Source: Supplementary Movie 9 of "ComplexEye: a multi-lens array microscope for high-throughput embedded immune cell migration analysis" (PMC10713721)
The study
The authors built a microscope with 16 small lenses that move beneath a stationary multi-well plate, so that many wells can be filmed at once. They used it to test 1000 known bioactive compounds on human neutrophils stimulated with fMLP, a bacterial-type peptide used to induce migration.

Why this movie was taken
It comes from the compound screen and sets three compound-treated wells beside a control. Neutrophils freshly isolated from healthy donors' blood were plated in a 384-well plate. Four panels: top left, fMLP control ("fMLP ctr"); top right, fMLP plus compound R10 G6; bottom left, fMLP plus R8 C4; bottom right, fMLP plus R14 D2. Compound names are positions in the screen. fMLP was 10 nM and compounds 5 µM in 0.1% DMSO. Imaging is bright-field with no fluorescent marker, at 37 °C, one frame per 8 s for about 1 h; the printed clock (h:min:s) runs from 00:00:00 to 00:59:52. Scale bar 50 µm.

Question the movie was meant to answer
How do the shape and movement of the neutrophils in each compound-treated well compare with those in the fMLP control over the hour?

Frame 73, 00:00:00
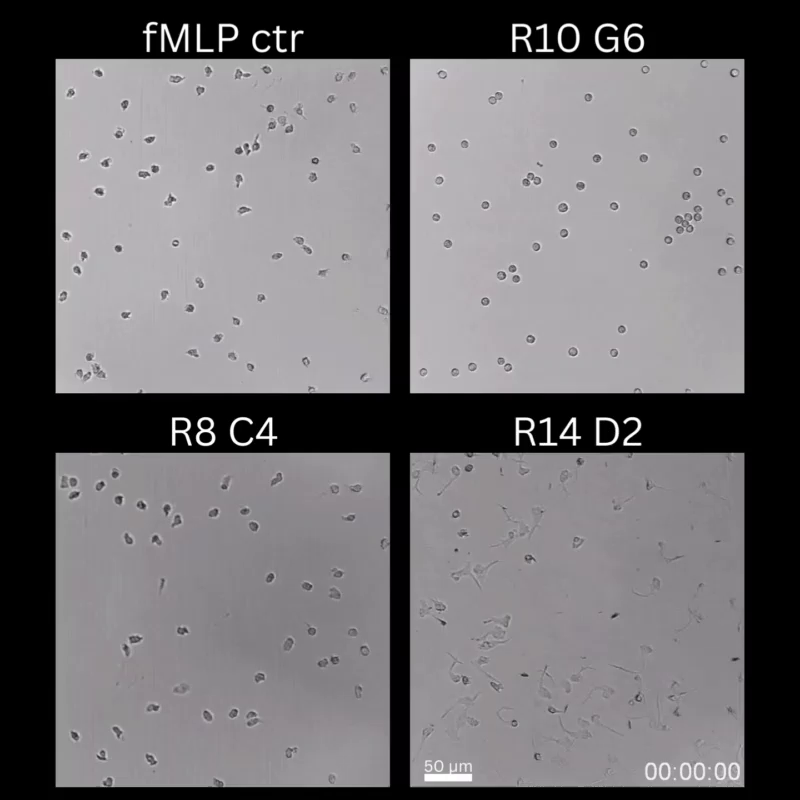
Human neutrophils are blood cells built for rapid crawling. In other work, fMLP binds the receptor FPR1, whose Gi protein drives PI3K and Rac signalling. Branched actin then pushes out a front while RhoA and myosin II contract and release the rear. With no described gradient, fMLP here probably stimulates undirected crawling, and the experiment asks which parts of that cycle each compound disturbs.

The wells already differ at clock zero, so the compounds probably acted before filming began. Control neutrophils have mostly broken symmetry, with irregular, elongated or pointed outlines suggesting active protrusion. With R10 G6, nearly every cell is a smooth sphere without visible protrusions, singly or in small clusters, as if polarisation is blocked; stimulus signalling or actin assembly could be the target, and roundness alone does not show death. R8 C4 cells are polarised or ovoid much like controls, so any effect may lie in their movement. Many R14 D2 cells are thin, flattened and drawn into long processes, beside a few compact ones. They probably spread but fail to retract their rears, as when RhoA–ROCK–myosin contractility is weak, though excessive adhesion could look similar. A still frame cannot show speed.

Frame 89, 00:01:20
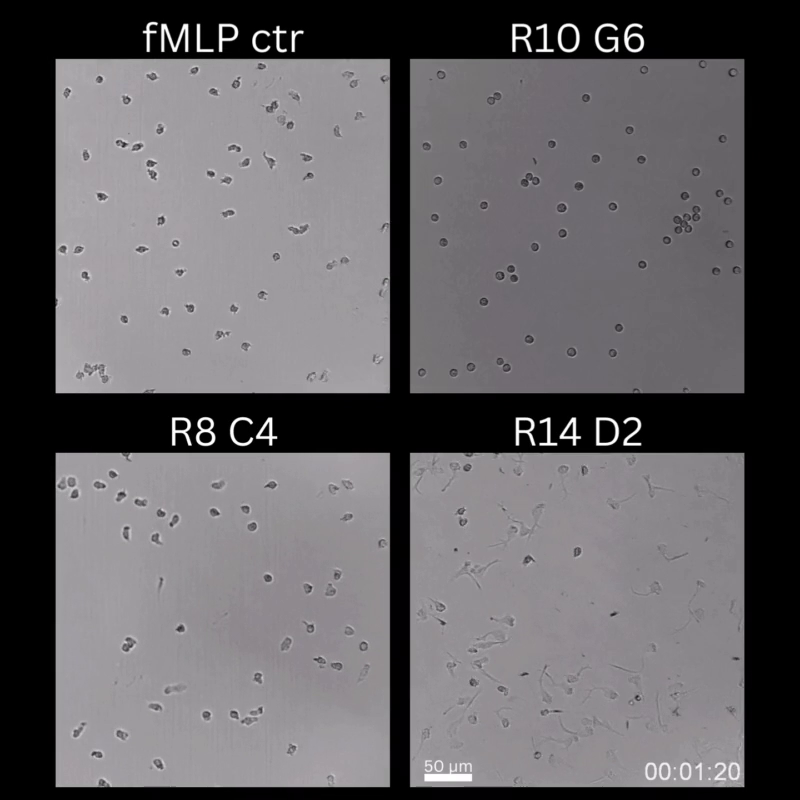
Control neutrophils are running the full crawling cycle: within 80 s many have moved about a cell length or more, changing outline as they go, so their fronts advance and their rears release. R10 G6 cells show none of this. They stay smooth and round, and their tiny displacements, mostly shared across the well, suggest passive drift or stage offset; the block probably lies at or before protrusion.

R8 C4 separates shape from travel. Some cells elongate or turn and a few shift noticeably, yet most stay within about one cell length of where they began. Their polarity machinery still works, but protrusions seem to yield less net movement, perhaps through weaker signalling or poor coupling to the substrate. One short interval cannot settle this.

In R14 D2, many long processes persist in nearly the same places while a few compact cells shift or change shape. This supports failed rear release, without distinguishing weak contractility from excess adhesion.

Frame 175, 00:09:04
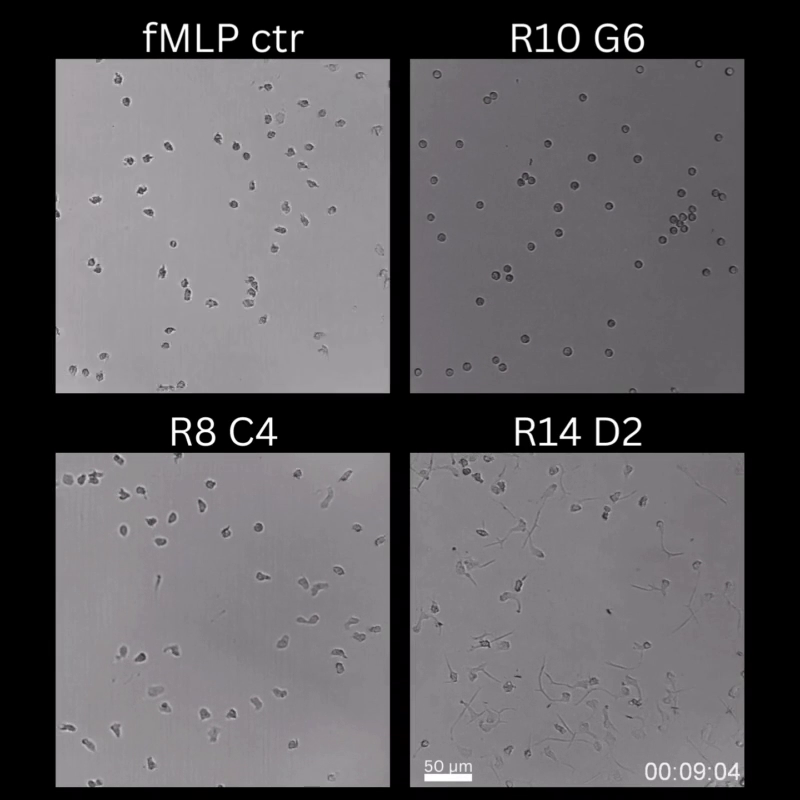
R14 D2 cells still drive their fronts forward but cannot bring the rest of the body along. One cell's broad head advances while its bent, thin tail stays anchored, so the process between them lengthens. In the upper part of the well, two broad heads move apart until the line between them is roughly 75 µm long. Each trails its own fixed tail, and the two tails cross, so these are probably two overlapping cells rather than rival fronts of one. The earlier note stressed processes that stay put; their tips are in fact moving. Actin-driven protrusion evidently works, and weak RhoA–myosin tension would fit: in other work, mouse neutrophils lacking filamin A activate RhoA and myosin poorly, polarise and extend normally, yet fail to retract their rears and become elongated (PMC3808352). Strong adhesion remains possible.

Control cells have rearranged almost completely. Two objects stay put: a small round body about 7 µm across, which may be a red cell or particle rather than a neutrophil, and a pale ring-like cell near the upper right. Most R8 C4 cells reshape and turn but remain near their starting positions, strengthening the case for reduced net travel. R10 G6 cells stay intact, round and protrusion-free; small displacements, mostly shared, look passive, so their block is sustained.

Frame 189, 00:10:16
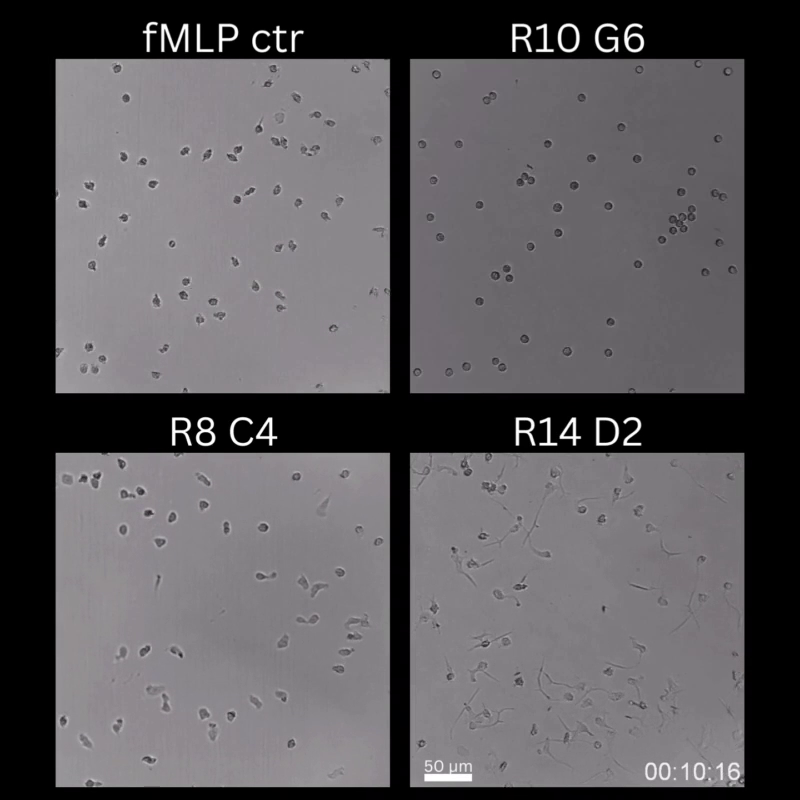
R14 D2 cells keep extending while parts of the cell stay fixed. The head of the bent-tailed cell moves about another 10 µm away, yet its far tail hardly shifts. Toward the right of the well, a straight process stays put as the nearby cell body moves off; whether a fine link remains cannot be resolved. The two overlapping cells near the top now span about 85 µm, and the upper one also meets a third cell. Front protrusion evidently still outpaces rear release; weak contractility and excess adhesion both still fit.

R8 C4 cells can lengthen and shorten with little travel: one near the well's centre stretches into two lobes joined by a narrow neck, while an elongated one at the upper right becomes compact. Their actin and cortex remain active, but shape change is poorly converted into displacement.

Many control cells shift a cell length or more. R10 G6 cells remain round and essentially stationary; only the illumination changes.

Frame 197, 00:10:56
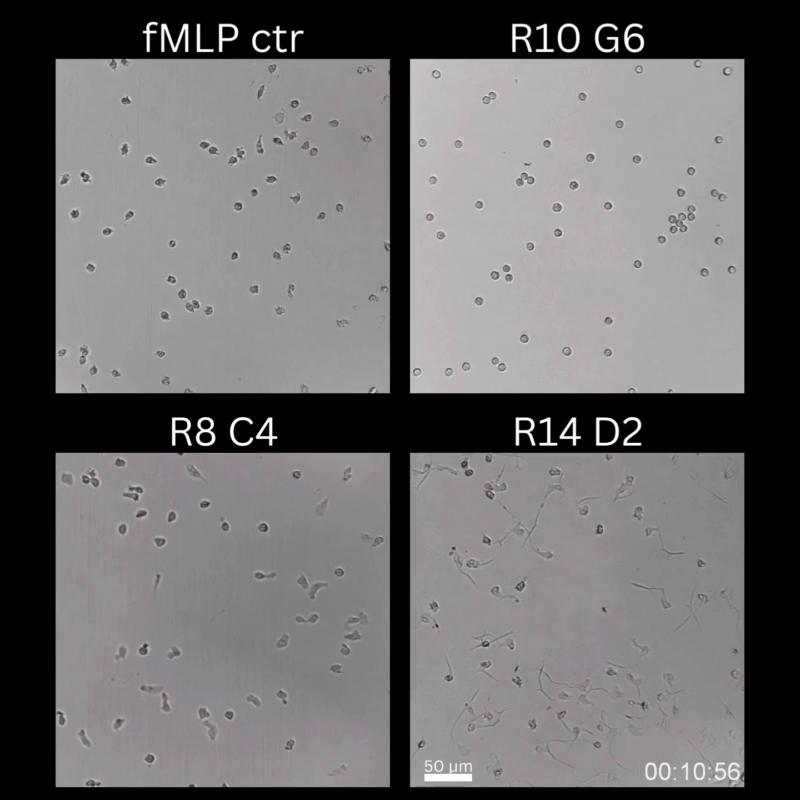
R14 D2 cells keep their rears attached while the cell body travels, and one case left open earlier is now clearer. The straight process toward the right of the well can be traced through a bend to the nearby cell body, so it is probably that cell's unreleased tail. The retraction block may be incomplete: just above and to the right, a cell that trailed a long thread at 10:40 looks compact and threadless by 10:56. It may have retracted or broken the thread, or the thread may have left focus. Slow, occasional release would fit either weakened contractility or strong adhesion.

In 40 s many control cells shift about a cell length, and most stay short, so front and rear remain coupled. R8 C4 cells still mostly reshape in place, including the two-lobed cell; one near the top stretches and moves roughly 10 µm, so travel is reduced, not abolished. R10 G6 cells remain round, with no protrusion.

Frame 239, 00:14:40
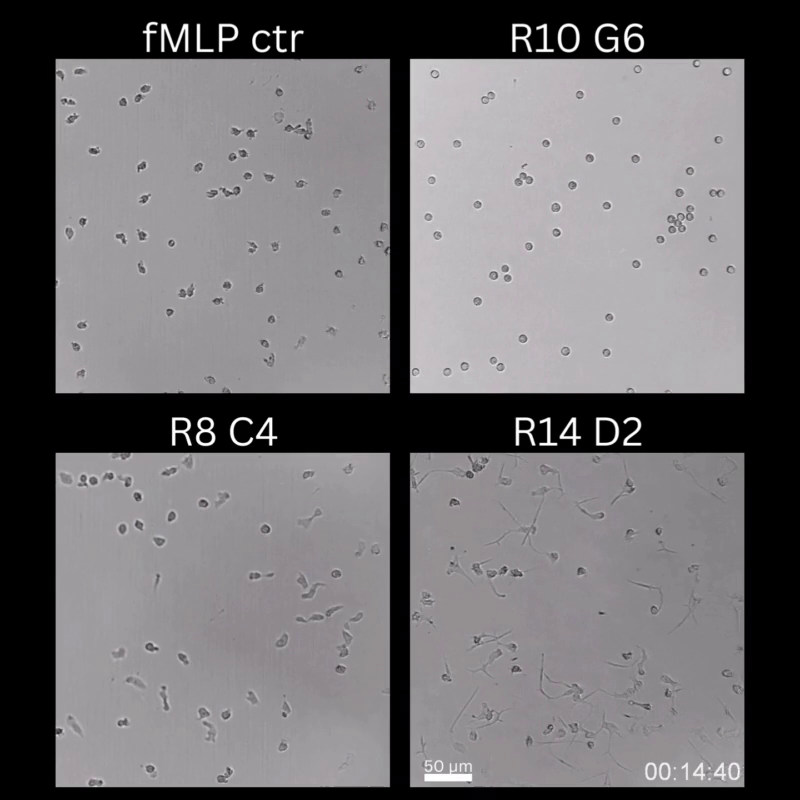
R14 D2 cells still hold long rear processes in place, but release does happen in some. The straight process toward the right stays almost fixed for nearly four minutes while its cell body swings round by about 13 µm, and a straight process at the lower left also persists. The bent-tailed cell's long tail is gone; a short branched piece and compact cells lie nearby, so it probably retracted or tore, although these cells cannot be matched with certainty. Near the top, arms now radiate from a shared centre, where cells overlap. Such uneven release still fits weak contractility or strong adhesion.

R8 C4 cells mostly reshape in place, yet a thinly spread one at the upper right elongates, draws out a narrow neck and creeps about 20 µm, supporting slowed rather than abolished travel. Control cells have again redistributed while staying short, unlike the small stationary round body. R10 G6 cells remain protrusion-free, with only minor, probably passive shifts.

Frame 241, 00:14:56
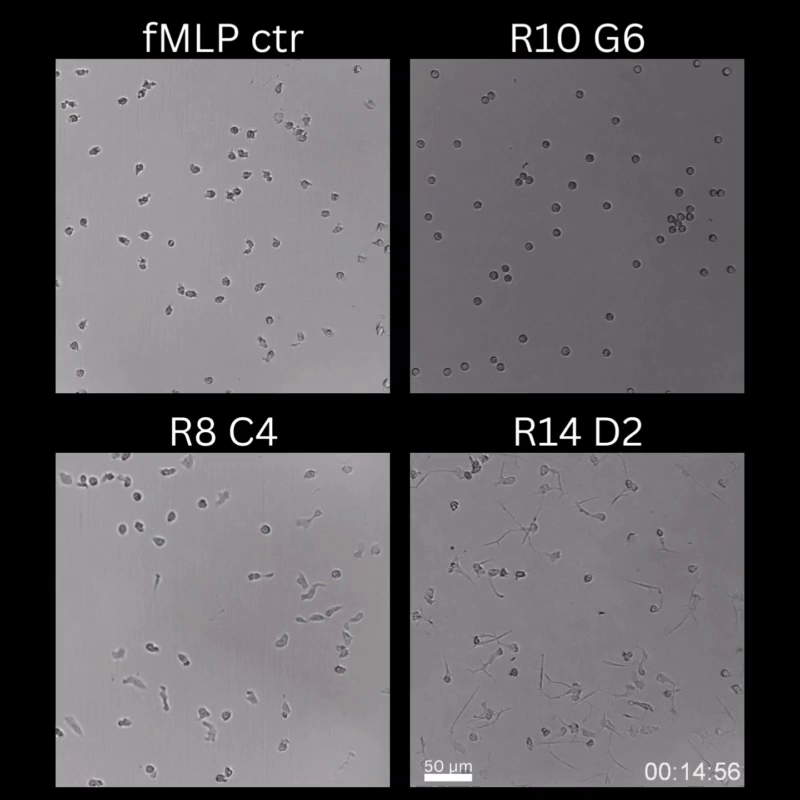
Control neutrophils remodel quickly enough for 16 s to show it: many change outline and shift a few micrometres, so protrusion and rear release are turning over within seconds. The small round body does not move or change shape at all, as expected if it is not a responding neutrophil.

R8 C4 cells barely change over the same interval. Most outlines, including several elongated and narrow-necked cells, are almost superimposable. This refines the earlier emphasis on poor conversion of shape change into travel: their protrusion and contraction cycle itself also appears slow, possibly because actin turnover or upstream signalling is reduced. A polarised shape can therefore persist with little ongoing movement.

In R14 D2, the long processes stay anchored, while one compact cell near the well's centre shifts roughly 10 µm. Cells without visible long tails can thus change position, although such a brief jump could include passive displacement. R10 G6 cells remain round and in place; the well's darkening is an illumination change, with no sign of a cellular response.

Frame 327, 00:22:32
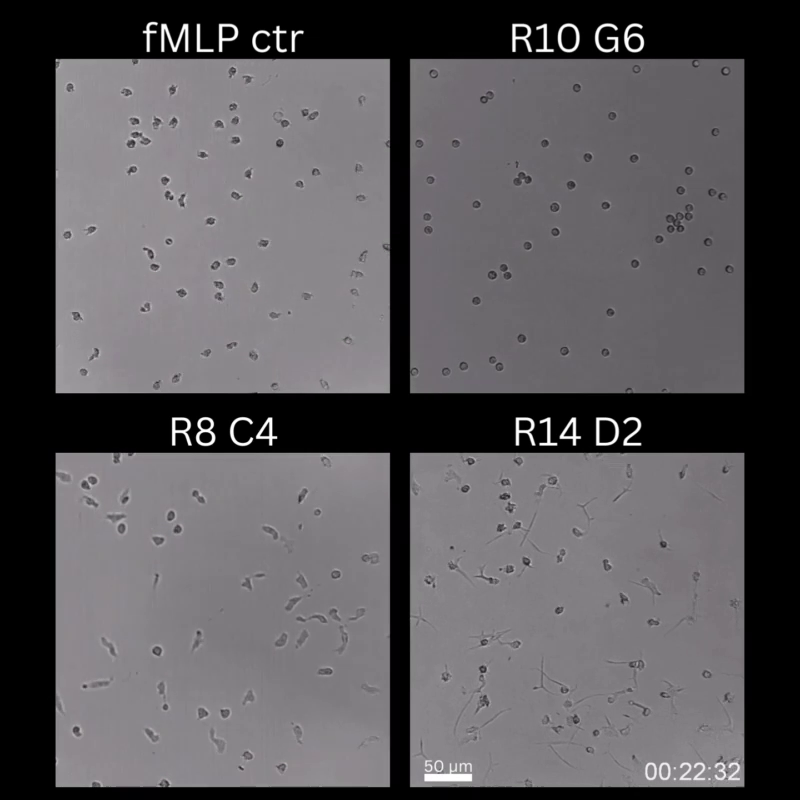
R8 C4 neutrophils can still break symmetry and crawl, but most do so slowly. A round cell near the upper centre stays round and almost fixed for about four minutes, then elongates by 19:52, so its stimulus response was delayed or intermittent rather than lost. At the lower left, a spread cell lengthens and creeps steadily about 40 µm in 7.6 min, roughly 5 µm/min. The earlier idea that shape change converts poorly into travel was therefore too broad: slow cycling with sustained direction is also possible, while several neighbours remain nearly stationary.

R14 D2 cells are shifting as a population: compact, dense bodies are clearly more numerous than at the start, and thinly spread ones fewer. Tails remain sharp, so focus alone does not explain it; cells are probably pulling their bodies together while their tails stay out. The bent lower process persists beside its cell, yet the straight process toward the right is no longer recognisable and the overlapping cells near the top have reorganised. Rear release is probably delayed and uneven, rather than absent.

Control cells redistribute extensively and remain short. R10 G6 cells stay smooth; one shifts about 10 µm without deforming, suggesting passive drift of a loosely attached cell.

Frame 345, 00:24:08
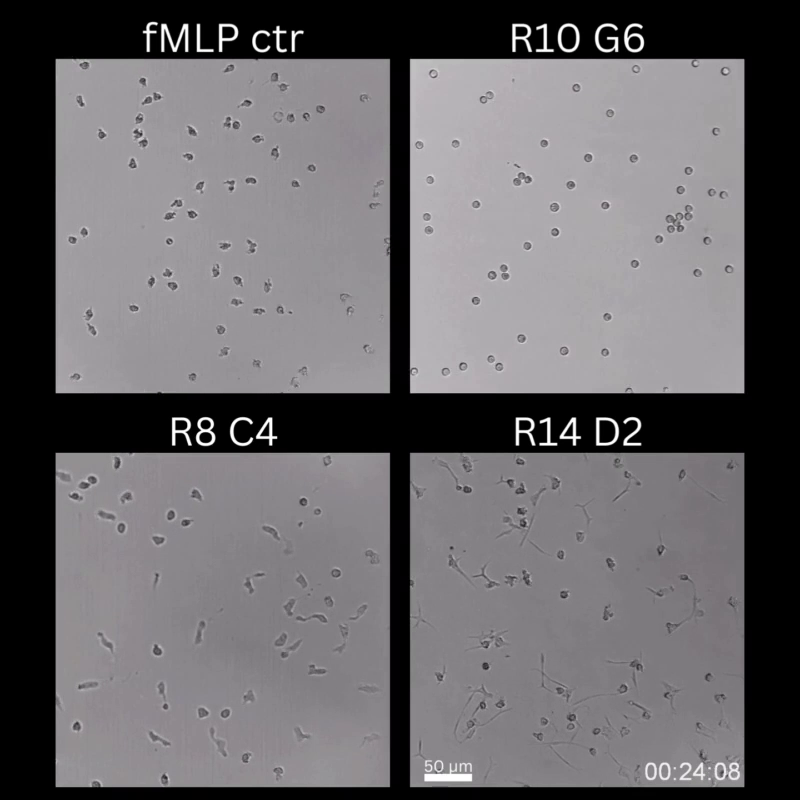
R14 D2 neutrophils leave tails long enough for other cells to run into. On the right of the well, a cell body holds a branched process that was already in place at 22:32. A separate compact cell moves up to the far end of that process at about 23:28 and stays against it, so by 24:08 two bodies are joined by a curved thin strand roughly 65-70 µm long. This is therefore two cells sharing a line, not rival fronts of one. At the upper right, a straight process is now continuous with a nearby compact body, so it is probably that cell's retained tail. The bent lower process and several straight ones barely move, so rear release still lags protrusion.

R8 C4 cells remain polarised and slow. The lower-left crawler advances about 9 µm, sustaining its earlier 5-6 µm/min, and trails a faint thread, perhaps a retraction fibre, which hints at some delay in detachment here too. An elongated cell near the top right is replaced by a round one, suggesting that polarity can be lost again.

Control cells again mostly redistribute while staying short. R10 G6 cells never deform; a few drift up to about 5 µm in differing directions, consistent with loose attachment.

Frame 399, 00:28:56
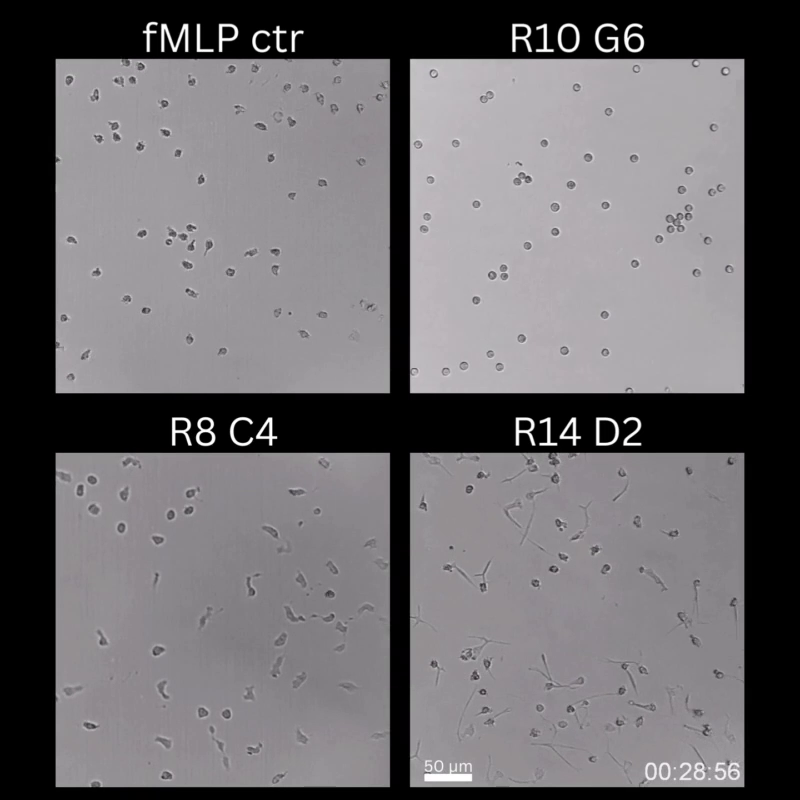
R14 D2 neutrophils keep advancing from fixed rear anchors. In the lower centre, one cell body moves roughly 18 µm while its bent tail stays rooted, so the process is drawn in a new direction. The branched process at the left and a straight one near the upper centre also persist for nearly five minutes. The curved strand on the right breaks up because the lower cell moves away; the upper cell keeps a straight process, so its own tail is still not released. Weak contractility and strong adhesion both remain possible.

In R8 C4, the lower-left crawler gains only about 15 µm (roughly 3 µm/min), shortens and no longer shows its trailing thread, so its polarity and speed fluctuate. Neighbours reshape and form narrow necks with little travel.

Control cells redistribute thoroughly; several now lie near the small stationary round body, perhaps by chance. R10 G6 cells remain spherical. A few drift by micrometres, and nearby debris also turns, supporting passive motion.

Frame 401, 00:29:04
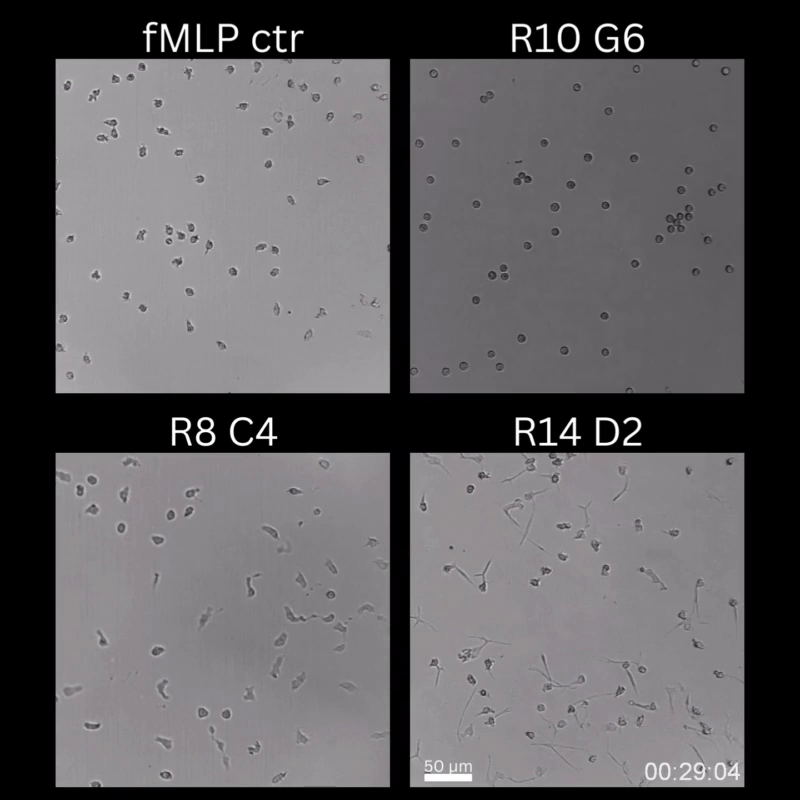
Control neutrophils still cycle protrusion and rear release fastest. Over this single step many change outline and shift about 2-13 µm, while the small round body stays put. The largest shifts should not be read as speeds, because the wells are not exactly in step with the printed clock and neighbours can be mismatched. Over the half hour so far, well-separated control cells average about 15 µm/min, against about 3 µm/min in R8 C4 and 2 µm/min in R10 G6, the last close to what drift and outline noise would give. R14 D2 bodies come out near 10 µm/min, though part of that is tails and bodies changing shape.

In R14 D2, several compact cells reshape or shift a few micrometres, one near the centre by about 7 µm, while the branched and straight processes stay in place. Motile bodies and anchored tails therefore coexist, again pointing to release as the weak step.

R8 C4 cells are nearly superimposable, with only slight outline changes, supporting a slow motility cycle. R10 G6 cells stay round and in place while nearby debris turns; the darkening is illumination, not a response.

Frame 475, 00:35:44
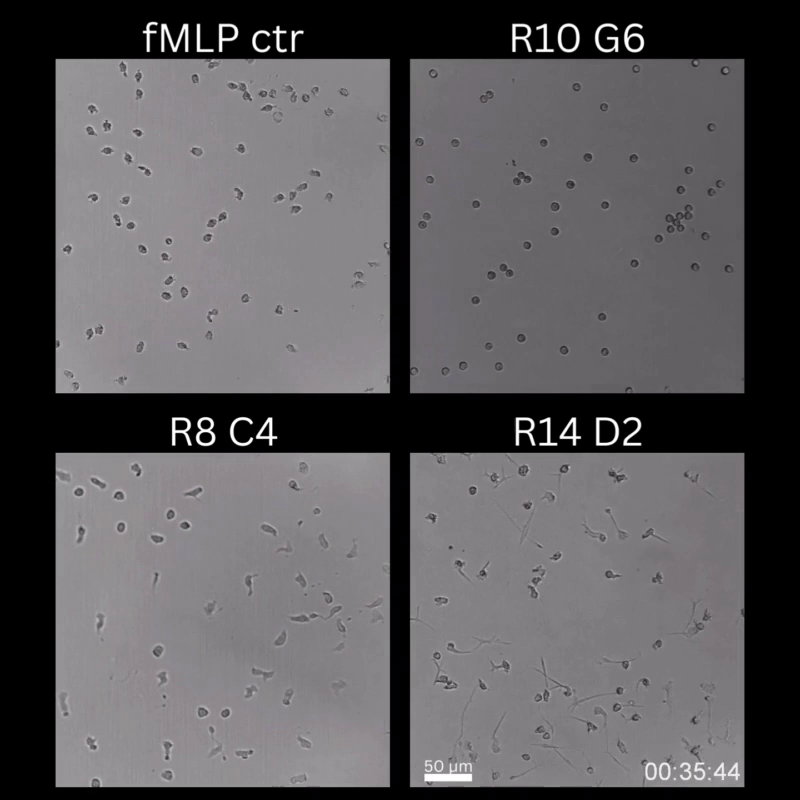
R8 C4 neutrophils run the motility cycle in slow motion, and individual cells can complete it. Near the upper left, a compact cell draws out into a long, narrow-waisted shape within about two minutes, stays stretched, then shortens by 35:44 about 30 µm away, roughly 4 µm/min. Its rear is released, but late. A cell lower in the well leaves small bead-like remnants behind, perhaps shed rear membrane. Several round and elongated neighbours hardly move, so the response differs between cells.

In R14 D2, branched and straight anchored processes persist, including the bent lower one. The Y-shaped cell at the left and its long-tailed neighbour have lost most of their extensions, while other cells near the top now trail tails. Tethers therefore turn over, with delayed release.

Control cells near the small round body have dispersed, weakening any idea of stable clustering. R10 G6 cells remain round; small, varied shifts still look passive.

